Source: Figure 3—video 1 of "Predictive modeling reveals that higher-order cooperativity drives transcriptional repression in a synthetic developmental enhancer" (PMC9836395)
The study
The authors put binding sites for the repressor Runt into the Bicoid-activated hunchback P2 enhancer of Drosophila melanogaster, film transcription live, and test whether thermodynamic models can predict the output from the measured amounts of the input transcription factors.

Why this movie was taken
To measure one of those inputs, the activator Bicoid. It is a confocal movie of a living embryo (eGFP-Bicoid; His2Av-mRFP; +) during nuclear cycles 13 and 14. The frames show one greyscale panel, taken to be eGFP-Bicoid; fluorescence in the nuclei is used as a proxy for Bicoid concentration. The embryo also carries a red histone marker, used to find and track nuclei; it does not appear to be displayed. The matching still in the paper spans 20–60% of the embryo length; which side is anterior is not labelled. The printed clock runs from 0 to 57 min. Scale bar 20 µm.

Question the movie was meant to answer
How is nuclear Bicoid distributed along the anterior-posterior axis, and how does it change over time in these nuclear cycles?

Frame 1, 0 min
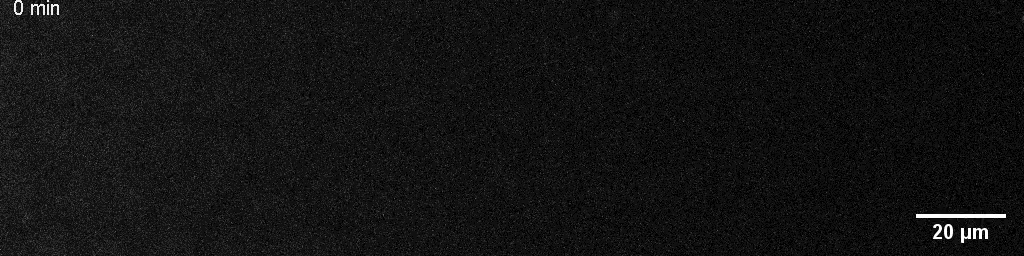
The embryo at this age is a syncytium: thousands of nuclei share one cytoplasm just beneath the surface and divide almost in synchrony. Bicoid protein is made from maternal mRNA anchored at the anterior pole. It spreads and is degraded, and earlier measurements show a roughly exponential decline toward the posterior. In interphase, nuclei import Bicoid and concentrate it above the surrounding cytoplasm, where it binds enhancers such as hunchback P2 and activates transcription. Here eGFP-Bicoid reports how much activator each nucleus holds, the input the authors need before asking how Runt represses that enhancer.

Right now Bicoid is not concentrated in any nuclei: even the close-up shows only grainy, diffuse signal. The likeliest reason is that the embryo is in the mitosis leading into cycle 13, when nuclear envelopes become permeable and Bicoid escapes into the cytoplasm. Without the histone channel I can't confirm that, and a focal plane missing the nuclei or signal too weak to resolve could look similar. The diffuse signal is about twice as strong at one end of the field as at the other and falls smoothly between them. The stronger end is probably anterior, suggesting that the gradient persists in the cytoplasm without nuclear accumulation, although uneven background could contribute. If this is mitosis, nuclei should refill within minutes.

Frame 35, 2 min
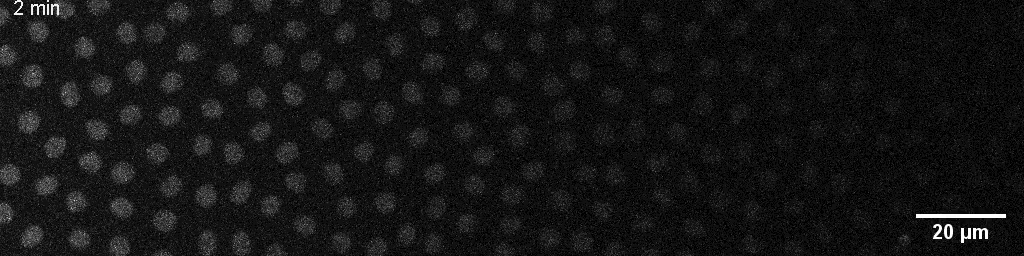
Newly forming nuclei are pulling Bicoid back in from the shared cytoplasm. By 1 min, small and often elongated nuclei stand out faintly. By 2 min they are larger, rounder and brighter, so import outpaces the dilution caused by swelling. This supports the earlier reading that the embryo was in mitosis: nuclear envelopes have probably resealed after division, opening cycle 13. The cytoplasm between nuclei looks slightly darker than before, as expected if Bicoid is moving inward; new synthesis is unlikely to fill nuclei this fast.

The refilled nuclei show the gradient clearly: they are brightest at one end, which must be anterior given Bicoid's source, and fade almost to background toward the posterior. Each nucleus seems to sample the local cytoplasmic pool, so the pattern returns soon after division. Anterior nuclei became visible first, but this probably reflects their higher Bicoid crossing the detection limit sooner; a mitotic wave could also contribute.

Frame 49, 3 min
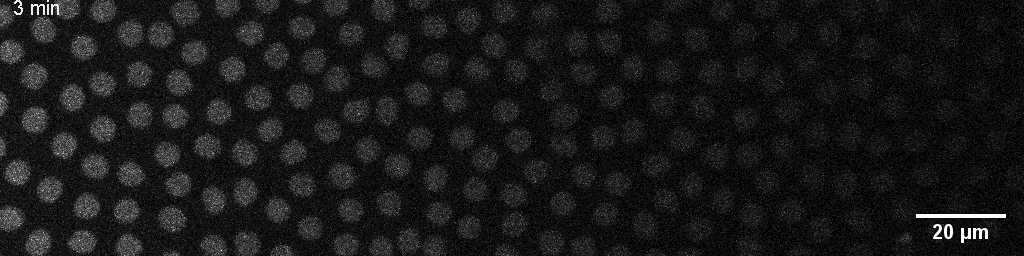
The nuclei keep importing Bicoid while they swell. In the anterior, the same nuclei can be followed throughout, and they widen by about a fifth, from roughly 5 to nearly 6 µm, becoming rounder and brighter. If they grow equally in all directions, their volume rises about 1.7-fold. Brightness would fall if their Bicoid content stayed fixed, yet its excess over the cytoplasm climbs by about a fifth at the anterior edge and by nearly a third elsewhere, so each nucleus has roughly doubled its Bicoid within a minute. Import through newly assembled nuclear pores probably drives this, and the swelling probably reflects chromatin decondensing as the nuclei take up protein and membrane. A shift in focus could enlarge the cross-sections, but would not easily explain such uniform rounding and brightening.

Toward the posterior, nuclei that were barely detectable now stand out faintly, while the anterior nuclei remain brightest. Filling therefore raises Bicoid along the axis without erasing the gradient. No nuclei divide, consistent with early interphase.

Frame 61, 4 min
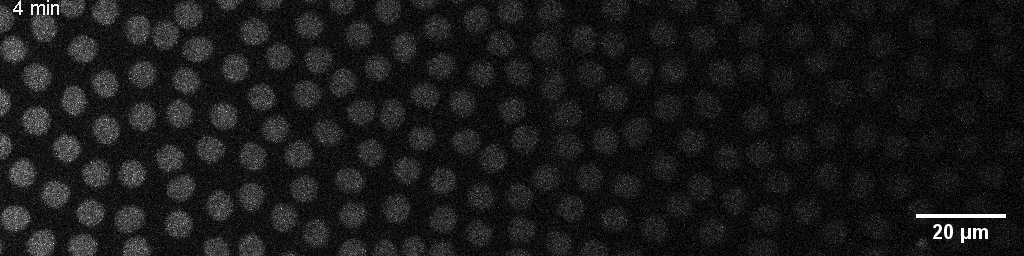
Nuclear Bicoid concentration is levelling off while the nuclei keep growing. The same anterior nuclei widen from about 5.9 to 6.4 µm, yet their eGFP-Bicoid brightness hardly changes. If they swell equally in all directions, that is roughly a quarter more volume, so each nucleus must still be gaining Bicoid, now at about the rate needed to offset dilution. Over the previous interval import outran swelling; the two now look nearly matched. Probably net import is slowing as outward leakage or export approaches the inward flux, or as the local cytoplasmic pool is drawn down. A small focus shift could account for part of the widening.

The distinction matters for the authors' model: activator binding at hunchback P2 depends on concentration, not total content, so the input to each enhancer is changing less than the amount of Bicoid per nucleus. The anterior-to-posterior decline persists, and no nuclei divide, consistent with continuing interphase.

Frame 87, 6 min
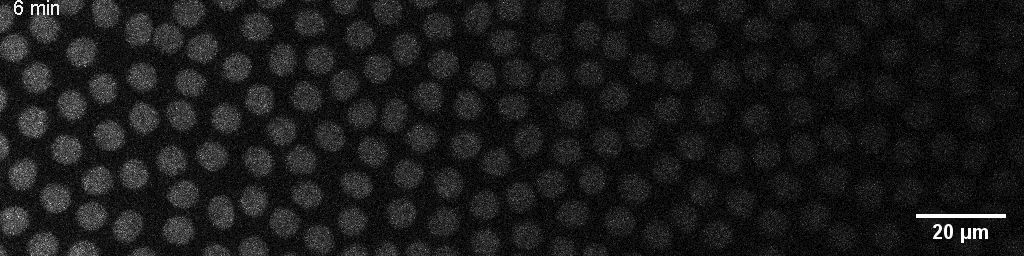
The nuclei have entered a slower phase of interphase: they still grow, but more gently, while their Bicoid concentration holds nearly steady or slips slightly. Followed individually, anterior nuclei widen by only about 8% over these two minutes, much less than during refilling. If they swell equally in all directions, that is about a quarter more volume. Their eGFP-Bicoid brightness shows no clear rise and may be a few percent lower, so each nucleus must still be gaining Bicoid, nearly but not quite as fast as the added volume dilutes it. This supports the earlier view that rapid filling is over, probably because Bicoid entering and leaving through the pores is nearing balance. In earlier live-imaging work, nuclear Bicoid likewise peaked soon after mitosis, then fell as nuclei expanded; bleaching could mimic a small drop here.

The anterior-to-posterior decline keeps its shape, so every nucleus appears to settle according to its local supply. For hunchback P2, this offers a relatively stable activator input that differs mainly by position. The nuclei shift slightly but none divides.

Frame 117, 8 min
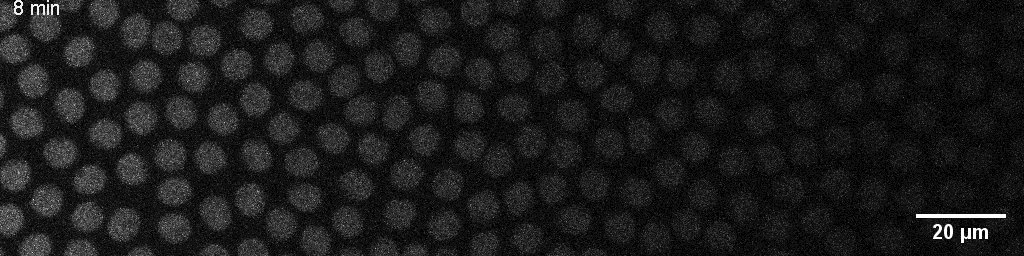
The nuclei are still swelling slowly, and their Bicoid concentration now appears to be drifting down. Anterior nuclei that can be followed throughout widen from about 6.6 to 7 µm, while their eGFP-Bicoid signal becomes slightly dimmer. This strengthens the earlier hint of a decline. If they swell equally in all directions, their volume rises by nearly a fifth, so dilution alone could explain a small drop even if each nucleus keeps all its Bicoid. Net import has probably become too slow to match the swelling; degradation may contribute, and bleaching or a focus shift could mimic part of the dimming.

The nuclei stay round and sharply distinct from the cytoplasm, so their envelopes still retain Bicoid and mitosis has not begun. The anterior-to-posterior decline persists, leaving hunchback P2 with an input that changes far more with position than over these two minutes.

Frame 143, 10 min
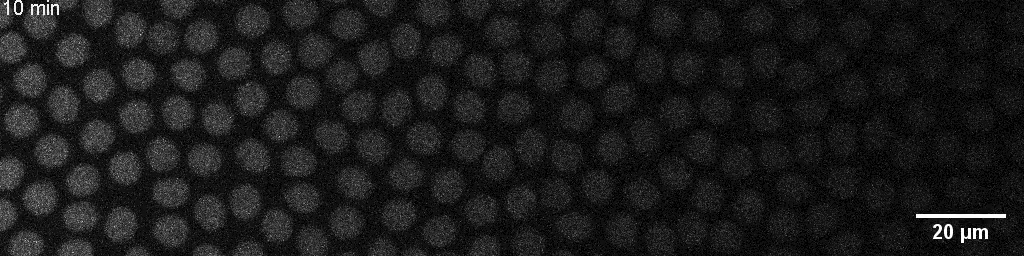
The nuclei remain in interphase, and their Bicoid concentration keeps slipping slowly as they approach full size. Anterior nuclei followed throughout widen by about 4–6%, to a little over 7 µm, and look slightly dimmer. Dilution by this growth could account for that small drop, with bleaching or slow net loss of Bicoid as alternatives. The signal stays spread through each nucleus with a clear edge against the cytoplasm, so the envelope still retains Bicoid and mitosis has not begun.

The most anterior nuclei also drift steadily about 1.5 µm toward the anterior and those midway along the field barely move, while more posterior nuclei drift nearly 1 µm the other way. The layer is therefore spreading away from mid-field along the long axis. Stage drift would shift all nuclei equally, so slow flow or relaxation of the shared cortical cytoplasm is more likely. Each nucleus carries its Bicoid with it, and the shift is tiny beside the gradient's known decay length of roughly 100 µm, so the input to hunchback P2 hardly changes.

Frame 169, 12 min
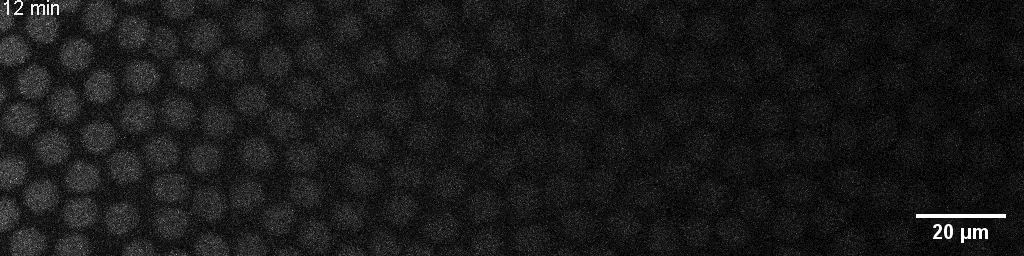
The nuclei are probably starting to release Bicoid as they enter the mitosis that ends cycle 13. For roughly the first minute their contrast with the cytoplasm slips slowly; then the loss accelerates, and by 12 min mid-field nuclei keep only about 40% of the contrast they had two minutes earlier. The most anterior and most posterior nuclei keep more, about 60–65%, but they too are dimmer, with softer edges and slightly brighter cytoplasm between them. Dilution cannot explain this, because the nuclei hardly grow. Bicoid leaking out as nuclear pores disassemble and envelopes become permeable would fit both the speed and the cytoplasmic gain.

Mid-field nuclei have lost proportionally more than those on either side, so release appears to start near mid-field and spread both ways, as in the mitotic waves known from this syncytium. A detection limit would instead hide the faint posterior nuclei first, so it cannot explain this order; embryo curvature or a tilted focal shift could still contribute. No chromosomes or divisions are visible here. If this is mitosis, the activator is leaving the nuclei, and hunchback P2 is losing its input.

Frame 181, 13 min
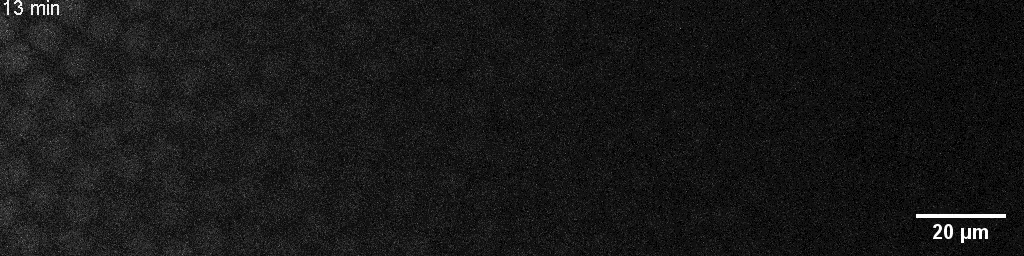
The anterior nuclei now release their Bicoid too, completing the collapse that began farther back. Mid-field nuclei fade into the background first, then the loss moves anteriorly over tens of micrometres within about a minute, leaving only blurred remnants at the anterior edge. Those nuclei dim without shrinking much while the cytoplasm between them brightens. This points to Bicoid spilling through permeable envelopes, since degradation or bleaching would not fill the gaps.

Posterior nuclei, though faintest, also outlast mid-field nuclei: scaled to their own starting contrast, both ends of the field reach half-loss about 30 s after mid-field. The detection limit cannot explain that order. It fits a mitotic wave starting near mid-field and spreading both ways at roughly 2–3 µm/s, though embryo curvature or a focal shift could contribute.

The diffuse signal still falls from anterior to posterior, much as at 0 min, so the gradient probably survives in the cytoplasm, ready for the daughter nuclei. Meanwhile hunchback P2 loses most of its concentrated activator. Chromosome separation is not visible here.

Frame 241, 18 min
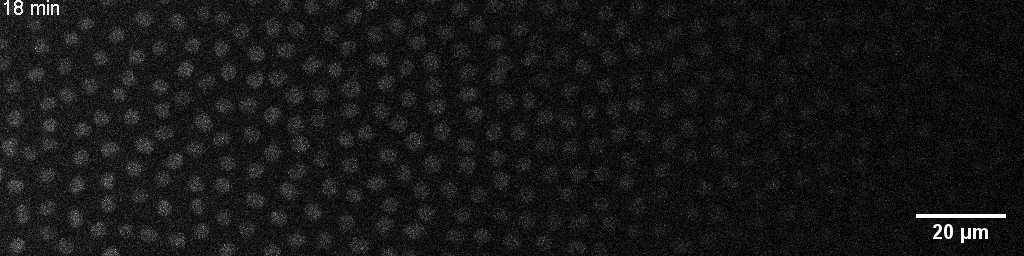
The nuclei have divided, and their daughters are importing Bicoid: this is the start of cycle 14. The remaining anterior nuclei fade by about 15 min, leaving a diffuse signal that still declines toward the posterior, so the gradient persists in the cytoplasm through mitosis. By 18 min the anterior region holds roughly twice as many nuclei as before, each only about 3–4 µm wide. This confirms the mitosis inferred earlier, although the chromosomes themselves were not seen.

Import restarts near mid-field. Faint small nuclei appear there at 17 min while the Bicoid-richer anterior is still blank, so the detection limit cannot explain the order. Release also began around there, so a mitotic wave that reached mid-field before the anterior fits both. At 18 min mid-field nuclei look slightly larger than the most anterior ones, and nearly as bright. The anterior daughters are probably still catching up, which temporarily flattens the nuclear gradient and makes hunchback P2's input depend on cell-cycle timing as well as position.

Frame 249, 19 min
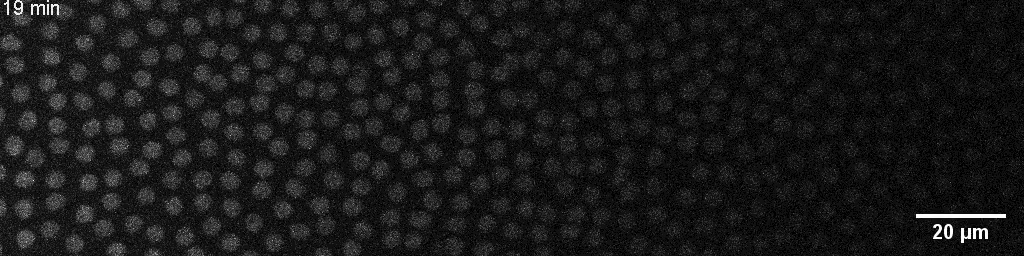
The anterior daughter nuclei are catching up, so the nuclear gradient is restored about a minute after it was flattened. Anterior nuclei that can be followed throughout widen from about 3.5 to a little over 4 µm, becoming rounder, sharper and clearly brighter. With equal growth in all directions, their volume rises by at least half, so Bicoid import is again outrunning dilution, as early in cycle 13. The cytoplasm between them darkens, as expected if its pool is being drawn in.

Mid-field nuclei also swell but brighten less, leaving the anterior ones brightest. This supports the earlier view that the flattening came from staggered mitotic exit rather than lost anterior Bicoid. Faint posterior nuclei become easier to see, too. hunchback P2's activator input is again set mainly by position.

Nuclei near the anterior edge shift by up to about 3 µm, partly toward the posterior, while mid-field ones move less and in a different direction. Stage drift cannot produce that; the cortex is probably relaxing and respacing its nuclei after division.

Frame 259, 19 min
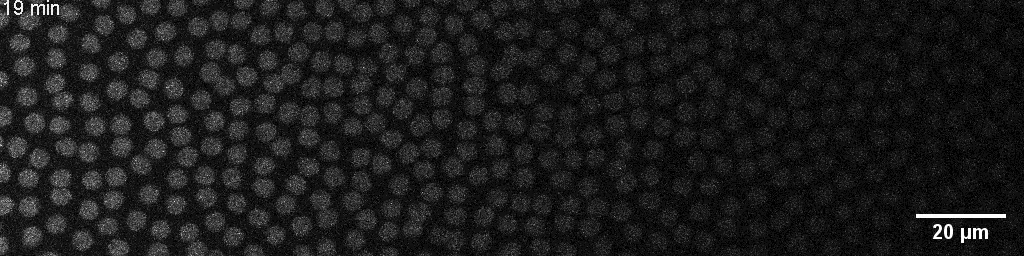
The newly formed cycle 14 nuclei keep importing Bicoid as they expand. Within the same clock minute, anterior nuclei that can be followed throughout widen from about 4 to 4.5 µm, becoming rounder with sharper edges. If they grow equally in all directions, their volume rises by roughly 30–40%, yet the excess of eGFP-Bicoid over the cytoplasm still climbs by about a fifth at the anterior edge. Each must therefore be gaining Bicoid faster than it swells, probably through recently assembled pores. The brightness gain is smaller than in the previous interval, when it was about two-fifths, so concentration may be nearing the plateau seen in cycle 13, though it is too early to tell.

Mid-field nuclei also enlarge but brighten little, so the anterior-to-posterior gradient persists and position again sets the input to hunchback P2. Anterior nuclei drift up to about 2 µm posteriorly, with neighbours moving different distances, while mid-field nuclei hardly move along the axis. This supports continued rearrangement of the cortex after division rather than stage drift.

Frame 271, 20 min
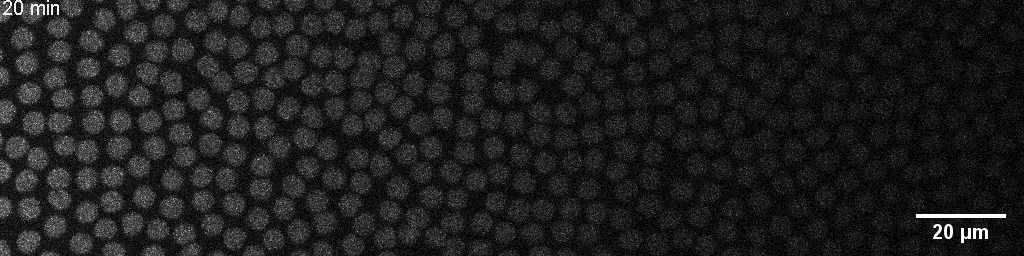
Nuclear Bicoid appears to be reaching its cycle 14 plateau in the anterior, while the nuclei keep swelling. Anterior nuclei that can be followed throughout widen from about 4.5 to 5 µm, yet their eGFP-Bicoid brightness stays nearly constant. With equal growth in all directions, their volume rises by roughly a third to a half, so each must still be gaining Bicoid at about the rate that offsets dilution. This strengthens the earlier hint of a plateau and resembles cycle 13, when concentration also levelled off a few minutes after nuclei reformed. Import probably still exceeds leakage; a focus shift could explain some widening.

Mid-field nuclei also enlarge without clearly brightening, so the anterior-to-posterior decline persists, and hunchback P2's input is steadier than the growing Bicoid content per nucleus suggests.

The posterior drift of anterior nuclei has largely stopped: they shift back and forth by under about 1 µm, suggesting that the cortex is settling after division.

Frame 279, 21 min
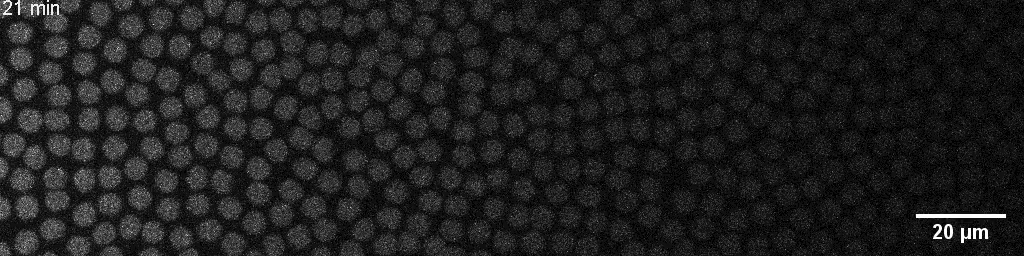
The cycle 14 nuclei are shifting from rapid refilling to slower growth, with Bicoid concentration staying on the plateau suggested earlier. Anterior nuclei that can be followed throughout widen only from about 5 to 5.2 µm, less than in the preceding intervals, and their eGFP-Bicoid brightness shows no clear change. With equal growth in all directions, their volume rises by roughly 10–15%, so each nucleus is probably still gaining a little Bicoid, just enough to offset dilution. Slower net import could be limiting further accumulation as entry and exit through the pores approach balance; a small focus shift could hide or mimic changes this modest.

The anterior-to-posterior decline keeps its shape, so hunchback P2's activator input remains set mainly by position.

Anterior nuclei now drift about 1 µm toward the anterior, partly undoing their earlier posterior drift, while mid-field nuclei hardly move along the axis. The cortex is therefore still settling, probably recoiling after division, rather than having come to rest.

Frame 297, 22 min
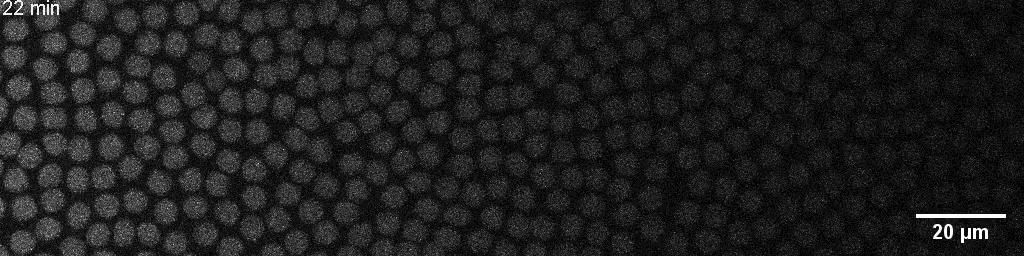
The cycle 14 nuclei have settled into slow growth, and their Bicoid concentration is holding on its plateau. Anterior nuclei that can be followed throughout widen only from about 5.2 to 5.4 µm. Their eGFP-Bicoid brightness shows no clear rise and may be marginally lower, within the grain of the signal. Bicoid entry and exit through the pores are probably close to balance, as in cycle 13 before its slow decline. Whether that decline will recur cannot be judged yet. The anterior-to-posterior gradient is unchanged, so hunchback P2's input still differs mainly by position.

Two nuclei break the pattern. In the anterior third of the field, a neighbouring pair that has been pressed together since just after division now dims to about two-thirds of its neighbours' brightness. They are probably being crowded out of the cortical layer and sinking below the imaged plane, although leaky envelopes could also dim them.

Anterior nuclei continue drifting toward the anterior by about 0.7–1.4 µm, while mid-field nuclei hardly move along the axis. This uneven motion extends the earlier recoil and again fits a cortex still relaxing after division.

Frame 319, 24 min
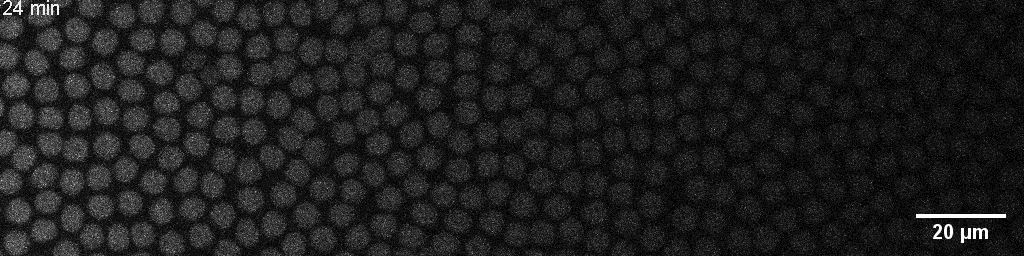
The cycle 14 nuclei are now close to a steady state: they have nearly stopped widening and their Bicoid concentration nearly holds. Anterior nuclei that can be followed throughout measure about 5.4–5.5 µm across, barely more than before, and their eGFP-Bicoid brightness is level or at most a few percent lower, so entry and exit through the pores are probably almost balanced. A stable cross-section does not prove a stable volume, however. In cycle 14, nuclei are known to lengthen perpendicular to the embryo surface as cells form, and this view would miss that growth. If it has begun, Bicoid uptake must be offsetting most of the dilution.

The crowded pair in the anterior third keeps fading, to about half its neighbours' brightness, while the nuclei around it stay bright. The loss is confined to these two, which favours their sinking out of the plane over any general release.

The anterior-to-posterior decline is unchanged, so hunchback P2's input stays steady at each position. Anterior nuclei creep another 0.7–2 µm toward the anterior, with close neighbours moving different distances, while mid-field nuclei hardly move along the axis. The cortex is probably still relaxing.

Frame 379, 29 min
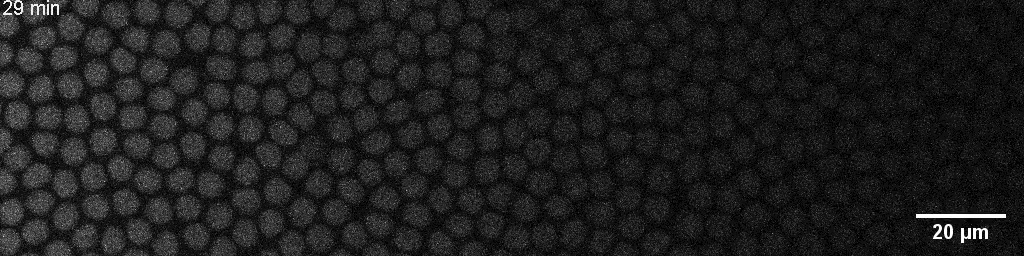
The cycle 14 nuclei are beginning to lose Bicoid concentration slowly, so the decline seen in cycle 13 now seems to be recurring. Nuclei that can be followed throughout lose roughly 6–8% of their excess over the cytoplasm in these five minutes, while widening only slightly from about 5.5 µm. So little visible swelling gives only limited dilution, but nuclei lengthening perpendicular to the surface, as known for this cycle, would dilute Bicoid out of sight. Net degradation is another candidate, and bleaching or a focus shift could contribute. Edges stay clear and the cytoplasm hardly brightens, so envelopes evidently still retain Bicoid.

The crowded pair in the anterior third disappears by about 27–28 min, leaving a dark gap, and a third nucleus nearer mid-field dims to about 60% of its neighbours. They have probably dropped from the cortical layer. In other embryos, single nuclei and adjacent pairs are known to leave the cortex for the yolk after faulty division or poor anchoring [PMC13197460]; here the depth is unseen.

The gradient persists, so hunchback P2's input weakens slowly but still depends mainly on position. Anterior nuclei creep about 1 µm farther anteriorly while posterior ones drift nearly as far the other way, so the layer is still spreading along its long axis.

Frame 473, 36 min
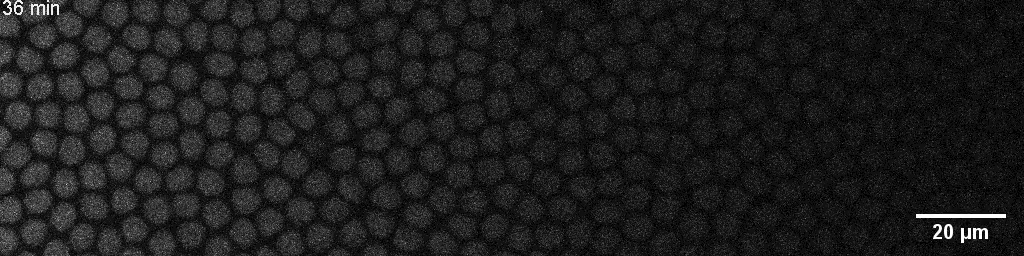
The cycle 14 nuclei are still in interphase, and their Bicoid concentration keeps falling slowly. Nuclei followed throughout stay about 5.5–5.8 µm wide but lose about 5–9% of their excess over the cytoplasm, and the faint posterior nuclei become harder to see. The cytoplasm between them does not brighten, so wholesale release is unlikely. Known nuclear lengthening along the hidden axis could dilute Bicoid, and degradation is increasingly plausible as maternal supply wanes. Bleaching could mimic the decline. The single dim nucleus near mid-field stays at about half its neighbours' brightness, as if held partly out of the plane.

These nuclei have held Bicoid for about 18 minutes since re-forming, longer than cycle 13 nuclei did before mitosis. This fits the known long pause in cycle 14, which gives hunchback P2 more time to respond to a weakening but still graded input.

The most anterior nuclei now jitter by well under 1 µm and end almost where they began, but the layer is not at rest: mid-field nuclei shift nearly 1 µm and posterior ones about 1.5 µm toward the posterior. The slow spreading along the long axis has passed to the posterior side.

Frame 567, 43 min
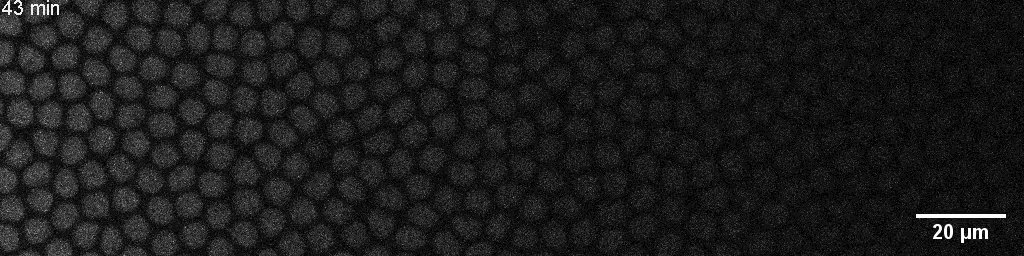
The cycle 14 nuclei keep losing Bicoid slowly, without dividing or visibly growing. Anterior nuclei followed throughout stay about 5.5–6 µm wide and end about 5% dimmer relative to the cytoplasm, which stays dark between them. Their envelopes therefore still retain Bicoid, and leakage into the cytoplasm is not evident. In earlier work, maternal bicoid mRNA is almost completely lost during cycle 14 [PMC3046954], and Bicoid, with a half-life of about 17–37 min early in that cycle, is then cleared because synthesis falls sharply [PMC6121778], so degradation outpacing synthesis is a probable cause. Hidden nuclear lengthening or bleaching could also contribute.

The anterior-to-posterior decline persists, but its overall level is falling, and the faintest posterior nuclei are merging with background. Any fixed Bicoid concentration is thus reached slightly farther anterior than before. If the dimming reflects real loss, each nucleus's input to hunchback P2 depends increasingly on time as well as position.

Anterior nuclei jitter by less than about 1 µm and end almost where they began, while posterior nuclei drift about another 1.2 µm posteriorly. The layer is therefore still stretching on that side.

